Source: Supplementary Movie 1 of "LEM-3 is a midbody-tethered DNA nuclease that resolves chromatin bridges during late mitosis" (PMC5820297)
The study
The authors work with early C. elegans embryos and study LEM-3, a nuclease found earlier in a screen for DNA repair genes; mutants lacking it are hypersensitive to DNA-damaging agents. They film embryos to ask where LEM-3 is during cell division and what it does for chromosome segregation.

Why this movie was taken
It is part of the basic description of LEM-3, apparently in an embryo with no RNAi or DNA damage (no treatment is given in the caption or labels). The embryo carries a YFP-LEM-3 fusion and mCherry-histone H2B, which marks chromatin. Two greyscale panels, apparently the same embryo: left YFP::LEM-3, right mCherry::H2B. Spinning-disk confocal; methods give one image every 10 s, at 23–24 °C. The printed clock runs from 0' 00" to 22' 30" (minutes and seconds); its zero point is not stated for the movie. No scale bar is seen in the two frames checked. The small text at the top left (angle, crop, intensity scaling) is image-processing information.

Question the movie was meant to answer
Where in the embryo is YFP-LEM-3 as cells divide, and does this change over time relative to the chromatin?

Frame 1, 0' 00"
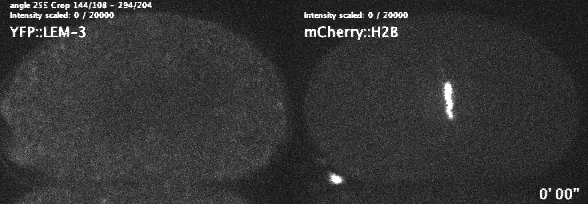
This is a C. elegans embryo, almost certainly the one-cell zygote, held in metaphase of its first mitosis. Its replicated chromosomes are holocentric, so kinetochores form along their whole length, and spindle microtubules align them into a plate. Normally, once cohesin is cleaved, the sister chromatids are pulled apart, a cleavage furrow cuts between them, and nuclei re-form in a larger anterior and a smaller posterior daughter. Any DNA still linking the sisters would lie in the furrow's path. LEM-3, related to human ANKLE1, carries a GIY-YIG nuclease domain that could cut such DNA, so where and when it concentrates bears on what it can act on.

At this moment, mCherry-H2B marks a single compact plate, seen edge-on and across the embryo's long axis, with no separation of sisters yet. The separate H2B-bright body at the embryo's edge is probably a polar body left from meiosis; polar bodies usually lie anteriorly, which would make that end the anterior. YFP-LEM-3 is faint and diffuse in the cytoplasm, with no enrichment on the plate and perhaps slightly less signal in the central, spindle-containing region. LEM-3 is therefore present but not detectably concentrated on metaphase chromosomes, although a small bound pool could be hidden in this noise.

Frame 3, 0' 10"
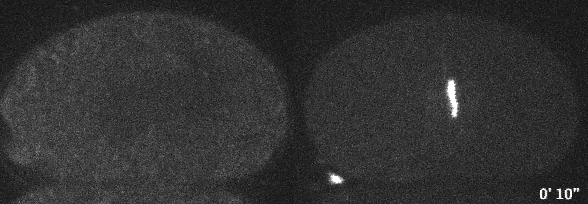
The zygote is still in metaphase, and its spindle has probably begun to be drawn toward the posterior. The mCherry-H2B plate stays single and compact, so sister chromatids have not visibly separated. It has shifted slightly away from the end with the presumed polar body, while that body and the embryo outline stayed put, so the chromosomes moved within the cell. The plate now lies a little past mid-embryo. In other work on C. elegans zygotes, PAR polarity leads to stronger pulling at the posterior cortex, where GPR-1/2–LIN-5 complexes engage dynein on astral microtubules; this off-centre spindle later makes the daughters unequal. The shift direction supports the anterior–posterior assignment, although one small step could also be spindle rocking.

YFP-LEM-3 remains diffuse, with no enrichment on the plate. The weaker signal in the central region persists, perhaps because the spindle excludes cytoplasmic material that carries LEM-3 or autofluorescence. Nothing yet suggests that LEM-3 is being recruited.

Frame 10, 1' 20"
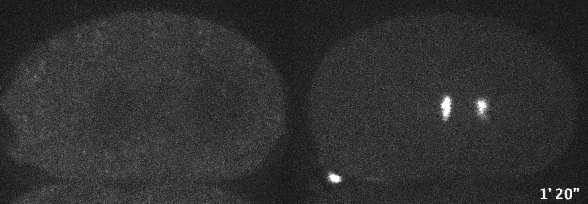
The zygote has entered anaphase: the H2B plate was still single at 0' 30" and two parallel sister sets were apart by 0' 50". APC/C activation has presumably let separase cleave cohesin. The sets part quickly, then more slowly, reaching a gap of roughly an eighth of the embryo's length. One set stays close to the old plate position while the other travels away from the presumed polar body, so elongation appears combined with posterior displacement of the whole spindle. In other work, cortical dynein pulling drives much of this anaphase B movement, with central-spindle microtubules regulating its rate. Chromatin dims and recovers while the polar body stays bright, so the sets probably rocked out of focus rather than lost histone.

YFP-LEM-3 remains diffuse, without visible enrichment on chromatin or between the sets. Two weaker zones now lie poleward of the sets, suggesting exclusion by the centrosome regions. No H2B bridge or furrow is visible, although thin DNA threads could escape detection.

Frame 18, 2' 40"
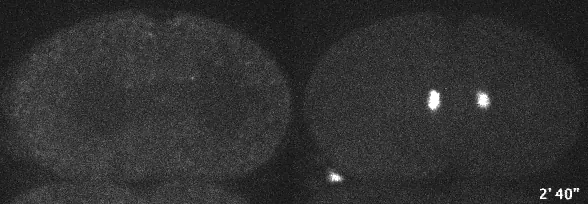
The zygote has moved from late anaphase into the start of cytokinesis. A shallow furrow appears at 2' 30" and is clearer now, indenting one side of the embryo between the chromatin sets, slightly posterior of mid-length. In other work, centralspindlin and astral microtubules position active RHO-1, which drives actomyosin contraction, and the zygote's ring often ingresses unevenly, as this one-sided notch suggests.

Spindle elongation continues slowly, widening the gap between H2B sets from about an eighth to a sixth of embryo length. The anterior set now moves toward its pole while the posterior set barely shifts, the reverse of the earlier pattern. Both sets are becoming shorter and blunter, but neither has visibly formed a nucleus. The posterior set's brief dimming at 2' 30" is probably rocking out of focus.

YFP-LEM-3 remains diffuse, without convincing enrichment at the furrow or chromatin; one speck is indistinguishable from noise. Larger weak zones poleward of the chromatin fit exclusion by expanding centrosomes and asters.

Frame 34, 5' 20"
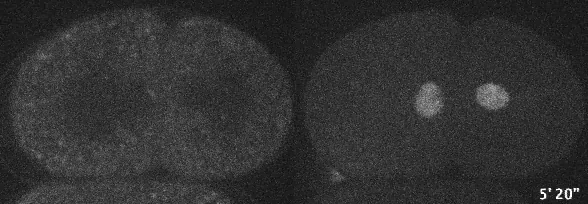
The embryo has passed through telophase and is rebuilding two interphase-like nuclei while cytokinesis continues. The H2B sets stay compact until 3' 30", are swollen and dimmer by 4' 00", and are smooth, rounded bodies by 4' 30" that later enlarge only modestly. CDK1 inactivation and phosphatase activity have presumably let chromatin decondense and the envelope re-form, with nuclear import driving the swelling. The dimming fits histone spread through a larger volume, not loss. Nuclear centres are now just under a quarter of embryo length apart, and no H2B bridge is visible.

Indentations now appear on both sides of the embryo, marking a boundary between a larger presumptive AB and a smaller P1, although complete closure cannot be judged.

YFP-LEM-3 does not visibly enter the new nuclei, which lie within broad weak zones. A faint short streak lies close against the P1-facing edge of the AB nucleus at 5' 10"–5' 20", rather than centred between the nuclei, with a weaker speck nearby at 4' 30". This could be LEM-3 beginning to gather on the AB side of the central spindle, but it is barely above noise.

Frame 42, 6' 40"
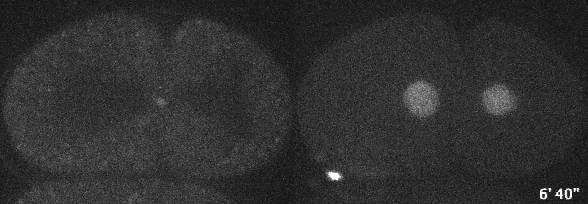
YFP-LEM-3 has now gathered at the presumptive midbody, where the cytokinetic ring squeezes the central-spindle microtubules into a narrow bridge. A faint spot appears at 5' 50", is nearly lost at 6' 20", and is compact and clearest at 6' 40". It lies on the AB–P1 boundary, nearer to the AB nucleus than to the P1 nucleus. At 5' 50" it is a short streak reaching from the AB nucleus to the boundary, so the earlier streak beside that nucleus may be the start of this build-up. Recruitment thus becomes detectable only about five minutes after anaphase onset. LEM-3 may be binding a midbody component, or being concentrated as the bridge compacts; the movie cannot separate these. No H2B thread reaches the spot, so visible bridging chromatin is not needed, but LEM-3 would be well placed to cut any fine DNA trapped there.

The nuclei round up by about 6' 00" and move apart to just over a quarter of embryo length, consistent with envelope expansion and centrosome-linked movement. YFP-LEM-3 shows no nuclear accumulation. The furrow deepens, but final abscission cannot be judged.

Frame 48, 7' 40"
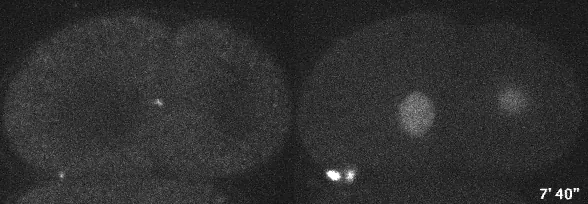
YFP-LEM-3 is becoming more concentrated at the presumptive midbody. The spot persists throughout and is more compact and about twice as distinct by 7' 30"–7' 40" as at 6' 40", while the surrounding cytoplasm is not visibly enriched. It stays at the AB–P1 boundary as the nuclei separate from just over a quarter to about a third of embryo length, so LEM-3 is probably anchored to the intercellular bridge rather than following either nucleus. Continued recruitment or further compaction of the bridge could each explain this.

The P1 nucleus makes most of the separating movement, toward the posterior, while the AB nucleus drifts sideways and becomes larger and more oval. Centrosomes attached to the nuclei, pulled by dynein, probably help drive this. Both nuclei dim at 7' 10" and AB then recovers, favouring focal drift over histone loss; P1 probably remains partly out of focus.

The second H2B body, glimpsed beside the first at 1' 50", 5' 30" and 6' 30", comes sharply into view at 7' 40" and is probably the other polar body. A bright YFP speck lies against it, where only weak YFP marks had accompanied the earlier glimpses. The recurrence makes LEM-3 or autofluorescent material on this body plausible.

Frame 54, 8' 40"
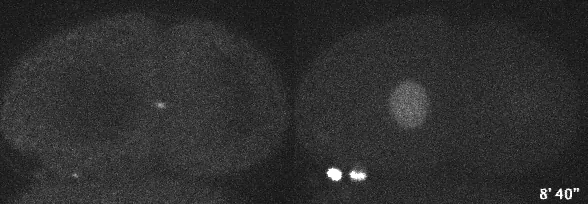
YFP-LEM-3 has settled at the presumptive midbody. Its compact spot stays on the AB–P1 boundary throughout, flickering (dimmest at 7' 50") without a clear further rise. Recruitment may be near balance, with the protein held by a stable scaffold. The AB nucleus drifts slightly away from the spot, and no H2B thread reaches it.

The AB nucleus stays smooth, large and oval, as expected in interphase. The P1 nucleus fades from 7' 50" and is undetectable by 8' 20", probably because it has left the focal plane. Envelope breakdown is unlikely, since it would leave condensed, H2B-bright chromosomes.

The second presumed polar body moves against and away from the first, which stays put, fitting a loose body in the perivitelline space. The YFP speck appears intermittently but follows the mobile body, strengthening the earlier hint of associated LEM-3. Bleed-through is unlikely because the brighter first body lacks a speck. It could be a meiotic midbody remnant, but that is a guess.

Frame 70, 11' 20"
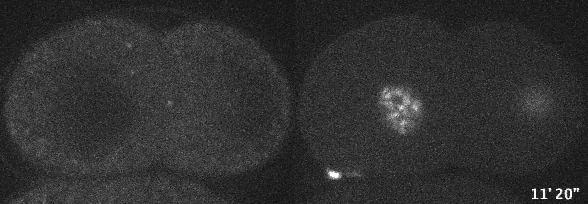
The AB cell has entered mitotic prophase. Its nucleus is smooth until about 9' 30", shows a first hint of texture at 10' 00", is patchy by 10' 30" and is filled with bright H2B clumps by 11' 20". Rising CDK1 activity has presumably let condensin compact the newly replicated chromosomes. The clumps still fill an oval nucleus-sized area, with no plate, so envelope breakdown is not evident.

P1 reappears faintly as a blurred, smooth glow, supporting the earlier focal-drift reading. In other work P1 enters mitosis about two minutes after AB, but this blur could hide condensation.

YFP-LEM-3 is not enriched on the condensing chromosomes. Its midbody spot persists but has lost about half its contrast by 11' 20", and sits slightly toward P1. The bridge may be drifting out of focus, but LEM-3 may also be leaving an ageing midbody: in a companion movie from this study, YFP-LEM-3 fades from a first midbody that keeps its ZEN-4 signal. In other work the first midbody remnant is inherited by P1 (PMC6983721). The notches between the cells are deeper, fitting rounding of the daughters.

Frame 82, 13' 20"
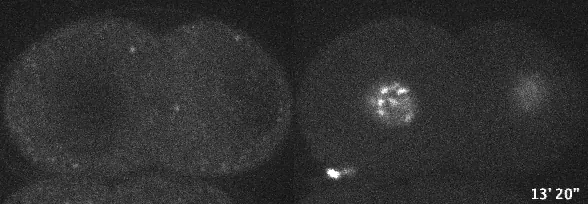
The AB cell is progressing through prophase, its chromosomes becoming more distinct. The many H2B clumps at 11' 20" resolve by 13' 20" into fewer, brighter short bodies separated by darker gaps, as expected when condensin compacts each chromosome. A weaker H2B haze still fills a rounded, nucleus-sized area around them. If part of it is unbound histone, the envelope is still holding it in, although out-of-focus chromosomes could contribute. No plate has formed. The nucleus also rounds up and drifts slightly anteriorly. P1's nucleus stays too blurred to stage.

YFP-LEM-3 remains weak over the AB nucleus, so condensation does not visibly recruit it. The midbody spot nearly fades around 11' 40"–12' 40" but returns from 12' 50", slightly farther into the P1 side. It regains only about half to two thirds of its best earlier contrast, so a remnant moving in and out of focus explains the flicker, while partial LEM-3 loss remains possible. Other specks near the AB and P1 surfaces, some persistent, could be LEM-3 or autofluorescent granules; nothing links them to chromatin.

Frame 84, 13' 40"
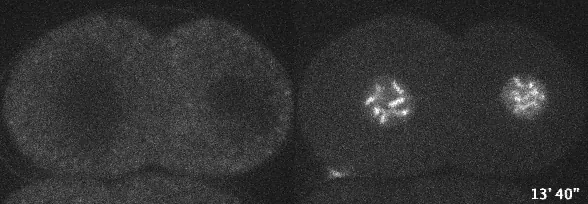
P1 is also in prophase, a stage its earlier blur had hidden. Its nucleus goes from a smooth glow to a round area packed with H2B-bright clumps and short threads within 20 s. Condensation normally takes minutes, so the chromosomes were probably condensing already and have now come into focus. A focal shift fits the simultaneous dimming of the presumed polar bodies. P1's chromatin is finer and more crowded, whereas AB's chromosomes are separate, thicker rods, many near the nuclear rim. AB therefore appears further along, consistent with the known AB–P1 delay, although different optical sections could exaggerate it. Both sets still occupy rounded, nucleus-sized areas with no plate, so envelope breakdown is not evident.

As P1's nucleus comes into focus, a YFP-poor disc of about the same size comes with it, so the intact nucleus itself excludes LEM-3 and its condensing chromosomes recruit none. AB's weak zone is broader than its nucleus, so organelles or asters around it may also exclude the protein. The midbody spot is faint at 13' 30" and undetectable by 13' 40", but most other specks fade too, so focus is a likelier explanation than LEM-3 release over these seconds.

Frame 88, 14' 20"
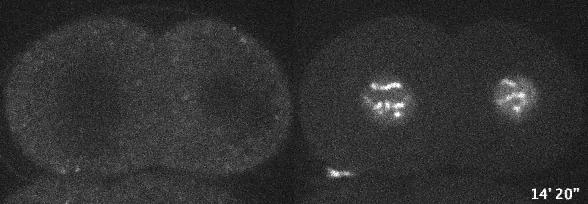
AB is in late prophase: its separate H2B-bright rods now lie mainly in two rows along the embryo's long axis, bordering a gap. This is not anaphase, because no plate preceded it and a rounded haze still surrounds the rods. If that haze includes soluble histone, the envelope still holds it in. In other work AB's spindle forms across the long axis, so rows in this direction could be early organisation around it, but a chance optical section through peripheral chromosomes would look similar.

P1's crowded threads give way to a few thicker rods within 20 s after 14' 00". Condensation may contribute, but a different section through the nucleus better explains the speed. P1's nucleus meanwhile moves slightly toward AB, probably carried by dynein-driven repositioning of its centrosomes.

YFP-LEM-3 remains low over both chromosome sets. A spot appears on the P1 side at 14' 00"–14' 10", then fades. It lies about 4–5% of embryo length from where the midbody spot was at 13' 20", closer to P1's nucleus, so it may be a separate speck and does not settle whether the midbody remnant still holds LEM-3.

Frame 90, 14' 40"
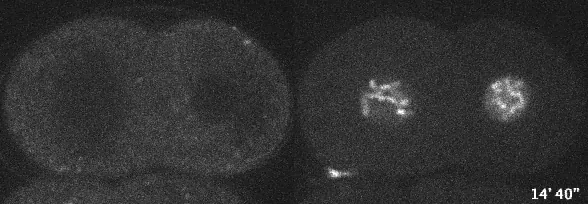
The AB chromosomes are rearranging late in prophase without yet congressing. The two rows break up by 14' 30", and at 14' 40" one long H2B-bright bar runs obliquely through the middle, with shorter rods around it. This weakens the idea that the rows marked early spindle organisation; a chance section, or chromosomes moving within the nucleus, fits better. The surrounding haze looks fainter on one side, so envelope permeabilisation may be near, but focus could explain this as well.

P1's nucleus moves about 3% of embryo length toward AB, almost all before 14' 30", consistent with dynein acting through its centrosomes. Its few thick rods give way to crowded, finer clumps again. Because condensed chromosomes should not loosen in 20 s, this supports the earlier view that different sections, possibly through a rotating nucleus, cause the switching. P1 still appears less advanced than AB.

YFP-LEM-3 remains low over both nuclei. The P1-side spot is not clearly visible, while a speck at P1's outer surface persists, so uniform focus loss does not fully explain the difference.

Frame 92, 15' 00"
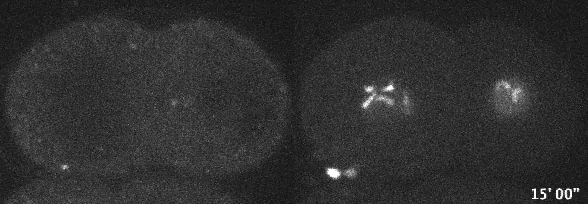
AB is probably beginning nuclear envelope breakdown. Its H2B haze has fallen to about half its level at 14' 20", as expected if soluble histone escapes through a leaky envelope. YFP-LEM-3 over the nucleus rises toward the level around it at the same time, which a simple loss of H2B focus would not explain. Four or five thick rods cluster in an X-like group, with a blurred one nearer P1, but no plate has formed. P1 keeps a rounded glow, with distinct chromosomes now only along one side. Because condensed chromatin should not become smooth in 20 s, sectioning again explains this better.

YFP-LEM-3 reappears on the P1 side of the cell boundary at 14' 50" as a streak of two adjoining specks; the one nearer AB is the more compact by 15' 00" and is the better candidate for the midbody remnant. The presumed polar bodies and their nearby speck sharpen at the same time, while P1's outer-surface speck disappears. These structures therefore probably lie at different depths, which supports a midbody remnant that still retains some LEM-3. Neither chromosome set shows LEM-3 enrichment.

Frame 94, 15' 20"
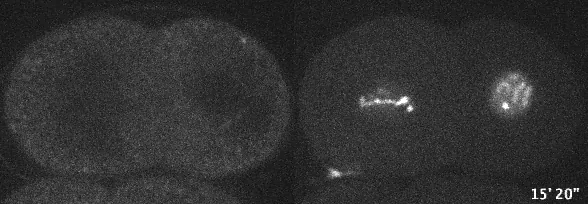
AB has passed nuclear envelope breakdown and entered prometaphase, with microtubules now presumably capturing its chromosomes and gathering them into a plate. The loose group of H2B-bright rods flattens through 15' 10" into a nearly continuous bar by 15' 20", and little haze remains, supporting the earlier reading of a leaking envelope. One compact clump lies just off the posterior end and faint chromatin remains to one side, so alignment is probably unfinished. The bar runs along the embryo's long axis, implying a spindle across it, as known for AB. A focal shift may exaggerate the speed.

P1 keeps a round, H2B-filled area crowded with threads and one bright clump, so it is still in prophase with a probably intact envelope, strengthening the case that AB leads P1.

YFP-LEM-3 has largely filled the former AB nucleus, while P1's nucleus stays a sharply YFP-poor disc. LEM-3 can therefore reach AB's chromosomes once the envelope opens, yet it is not enriched on the forming plate. Its presumed midbody remnant blurs and vanishes as the polar bodies dim and P1's outer-surface speck returns, again favouring different depths over sudden release.

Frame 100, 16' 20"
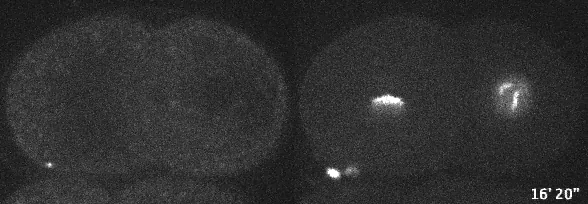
AB has reached metaphase, or is very close to it. Its chromosomes briefly form two parallel lines at 15' 30", merge by 15' 40", then settle through a lumpy stage at 15' 50" into a smooth, slightly curved plate by 16' 20", about a third shorter than the bar at 15' 20". The lines close again, so they were not anaphase; chromosomes arranged around a hollow spindle centre fit better. The one-sided H2B haze probably comes from a tilted plate. Kinetochore–microtubule forces presumably drive the compaction, and sisters remain together.

P1 keeps separate rods within a round haze, so it still appears to be in prophase. The haze weakens by 16' 20", but the same region remains distinctly YFP-poor, so its envelope probably still excludes LEM-3.

YFP-LEM-3 mixes into AB's spindle region without enrichment on the plate, matching the zygote's metaphase. A compact speck returns near the presumed polar bodies from 15' 50" and moves toward the first, sitting beside it by 16' 20"; it no longer tracks only the second body. The midbody remnant does not clearly return, so depth alone no longer fully explains its absence.

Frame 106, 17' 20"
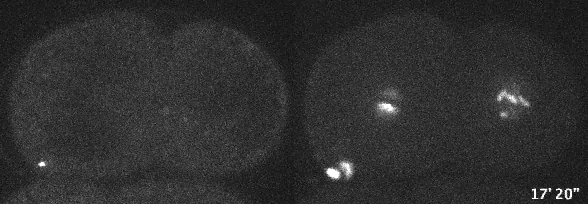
AB has entered anaphase. Its H2B plate stays single through 17' 00", splits into two bands by 17' 10", and the gap widens from about 3% to 5% of embryo length by 17' 20". Unlike the parallel lines at 15' 30", this split follows a compact plate and keeps widening, so separase has presumably released the sisters. They part across the long axis, as expected from AB's transverse spindle. One set dims, probably because a tilted spindle carries it out of focus. No H2B bridge is visible.

P1's rods keep a round haze until about 17' 10"; it then weakens as they gather into a jagged, oblique row with a clump to one side. The YFP-poor disc over P1's nucleus starts to fill at 17' 20", as AB's did. P1 is therefore undergoing envelope breakdown, more than two minutes behind AB.

YFP-LEM-3 is not enriched on or between AB's separating chromatids, as in the zygote's anaphase. A faint speck returns near the AB–P1 boundary from 16' 50", possibly the old midbody remnant. The polar-body speck flashes at 17' 20", the strongest YFP spot of the movie so far, but beside the first body rather than the second.

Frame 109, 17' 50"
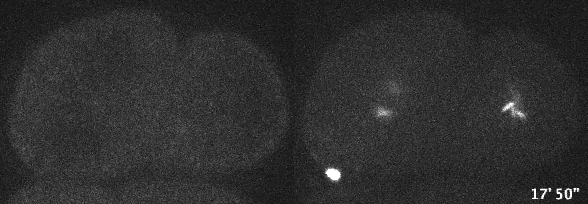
AB is moving through anaphase, its sister chromatids now well apart. The gap between the H2B sets widens from about 5% to 9% of embryo length, fastest before 17' 40" and slowing afterwards, as in the zygote. The set farther from the presumed polar bodies drifts posteriorly, tilting the division axis. In other work, AB's spindle skews during anaphase, helping to place ABp posterior to ABa. Both sets dim while one polar body stays bright, so defocus is likelier than histone loss. No H2B bridge is visible. The notch between AB and P1 also deepens and shifts posteriorly, perhaps because AB is elongating against P1.

P1 has entered prometaphase: its separate clump disappears by 17' 40", possibly gathered in, little haze remains, and YFP-LEM-3 over the former nucleus now equals the surrounding cytoplasm. Its chromosomes still form an angular cluster, not a plate.

YFP-LEM-3 shows no enrichment on or between AB's sets, or on P1's now accessible chromosomes. Boundary specks flicker, leaving the old remnant unresolved. The polar-body speck fades beside the first body at 17' 30" and is gone by 17' 40". The second body disappears too, but the speck had already left it, so shared focus does not show that they are attached.

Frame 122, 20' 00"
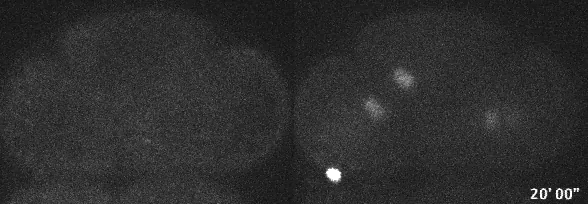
AB has gone from anaphase into telophase and begun cytokinesis. A notch appears on the anterior side by 18' 30" and persists, placing a furrow between presumptive ABa, nearer the polar body, and ABp. The H2B sets separate slowly from about 9% to 15% of embryo length while their axis turns from nearly transverse to about 45°, supporting the earlier reading of spindle skew. By 20' 00" both sets are broader and more diffuse, so decondensation has probably begun, about three minutes after anaphase onset as in the zygote. No H2B bridge is visible.

P1's chromosomes form a compact plate across the long axis by 18' 10", then blur out of focus. Two faint patches lie along that axis at 20' 00", suggesting anaphase, with onset hidden after 18' 50" but compatible with a roughly two-minute delay behind AB.

YFP-LEM-3 is not enriched on AB's chromatin or between its sets; the zygote's signal also appeared later than this. Two specks lie between AB's sets and P1 from 18' 10"; the more anterior is clearest at 18' 40"–19' 00", the other lasts to about 19' 10", and a speck is seen again at 20' 00". Either could be the old midbody remnant; neither lies on AB's division plane between its chromatin sets.

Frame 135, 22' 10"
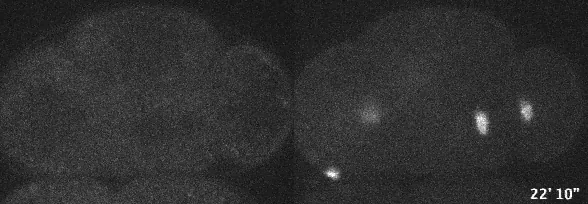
P1 has completed most of anaphase, confirming the earlier hint at 20' 00". Its H2B sets are lost to defocus around 20' 40", then lie about 12–13% of embryo length apart at 21' 10", up from about 7% at 20' 00", and reach about 16% by 22' 10", so separation has slowed by about half. Both sets are still compact and no H2B bridge is visible. The posterior set now sits inside a rounded contour, suggesting that presumptive P2 is furrowing away from EMS, though closure cannot be judged. ABa, running ahead, has a rounded, diffuse nucleus, consistent with decondensation and envelope reassembly; ABp's chromatin is out of focus. The presumptive cells approach the four-cell arrangement.

YFP-LEM-3 is not enriched on chromatin or between either pair. Weaker zones poleward of P1's sets again fit exclusion by centrosomes. AB is only now at the post-anaphase age when the zygote's midbody spot became persistent, and with ABp defocused, its absence is inconclusive. The speck near the old boundary fades after 20' 20"; another, at P2's outer edge, remains unidentified.

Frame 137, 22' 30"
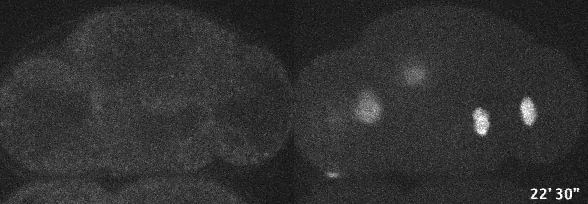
The embryo is finishing its second round of mitosis, and P1's daughter sets are starting to look more like nuclei. Their H2B bodies become broader, smoother ovals while the gap stays near 16% of embryo length, so anaphase B is essentially over. Early decondensation is plausible, about as long after the estimated anaphase onset as in the zygote, but the simultaneous brightening suggests better focus contributes. No H2B bridge is visible.

ABp's nucleus comes back into view, faint and rounded, and ABa's looks larger and brighter while the polar body dims. This fits a change of section, and both AB daughters appear to have decondensed chromatin. The contours of ABa and P2 are clearer, close to a four-cell arrangement, although abscission cannot be judged.

YFP-LEM-3 remains low over the nuclei and P1's chromatin, with no distinct midbody spot. AB's midbody may lie out of focus, and P1 is younger than the zygote was at recruitment. The movie thus ends with late midbody recruitment supported only by the first division.

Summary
In the early embryo, spindles separate replicated chromosomes, cytokinetic rings divide the cells, and nuclei re-form. The zygote went from metaphase (0' 00") into anaphase between 0' 30" and 0' 50". Its spindle shifted posteriorly, consistent with known polarity-driven cortical pulling. A furrow appeared at about 2' 30", and rounded nuclei re-formed by 4' 30" in the larger AB and smaller P1. YFP-LEM-3 stayed diffuse until a faint streak beside the AB nucleus at 5' 20" and a spot from 5' 50" on the AB–P1 boundary, at the presumptive midbody. The spot was compact by 7' 40", lost about half its contrast by 11' 20" and became intermittent. AB condensed its chromosomes from about 10', lost its envelope around 14' 50"–15' 20", reached metaphase by 16' 20" and entered anaphase by 17' 10". P1 followed roughly two minutes later. YFP-LEM-3, kept out of each prophase nucleus, filled the space when its envelope opened. By 22' 30", AB's daughters had diffuse nuclei and P1's anaphase was ending, with contours close to a four-cell arrangement. No chromatin bridge was visible.

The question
The movie answers partly. YFP-LEM-3 is mostly diffuse, with no visible enrichment on metaphase plates (0' 00", 16' 20"), separating sisters (1' 20", 17' 20") or prophase chromosomes (13' 40"). About five minutes after the first anaphase onset it gathers at the presumptive midbody (5' 50"–8' 40", clear at 6' 40" and 7' 40"), where it could meet DNA left in the bridge. No midbody marker is shown here, but in a companion movie from the study the LEM-3 spot coincides with ZEN-4, supporting the identification. The signal is weak, focus drifts, and the second divisions do not visibly repeat the recruitment before filming ends. DNA cutting and segregation function are not tested.

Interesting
First, a YFP speck accompanies the second presumed polar body (7' 40"–8' 40"), but by 16' 20"–17' 20" it lies beside the first and is at its brightest. It may be LEM-3 on a mobile meiotic midbody remnant, or autofluorescent material. Confidence is low; film meiosis with a midbody marker and untagged controls.

Second, the midbody spot weakens and shifts toward P1 (11' 20", 15' 00"). In other work P1 always inherits this remnant (PMC6983721), and in the companion movie LEM-3 fades from it while ZEN-4 stays. LEM-3 may therefore leave the remnant before the scaffold does. Confidence is moderate for the shift, and low to moderate for loss here because focus varies. Full z-stacks with membrane and midbody markers, plus bleaching controls, would test it.

Third, P1's prophase nucleus is a sharply YFP-poor disc (13' 40"–17' 10") that fills within about 30 s as its H2B haze disappears, and AB's fills earlier, around 15' 00". The envelope thus appears to keep the nuclease from chromosomes until mitosis. LEM-3 is known to be excluded from interphase nuclei and has predicted export signals (PMC11975286). Confidence is high for low nuclear signal, moderate for envelope control because focus also shifts, and low for mechanism. A nuclear-envelope marker, and blocking export or mutating a candidate signal, would test this.

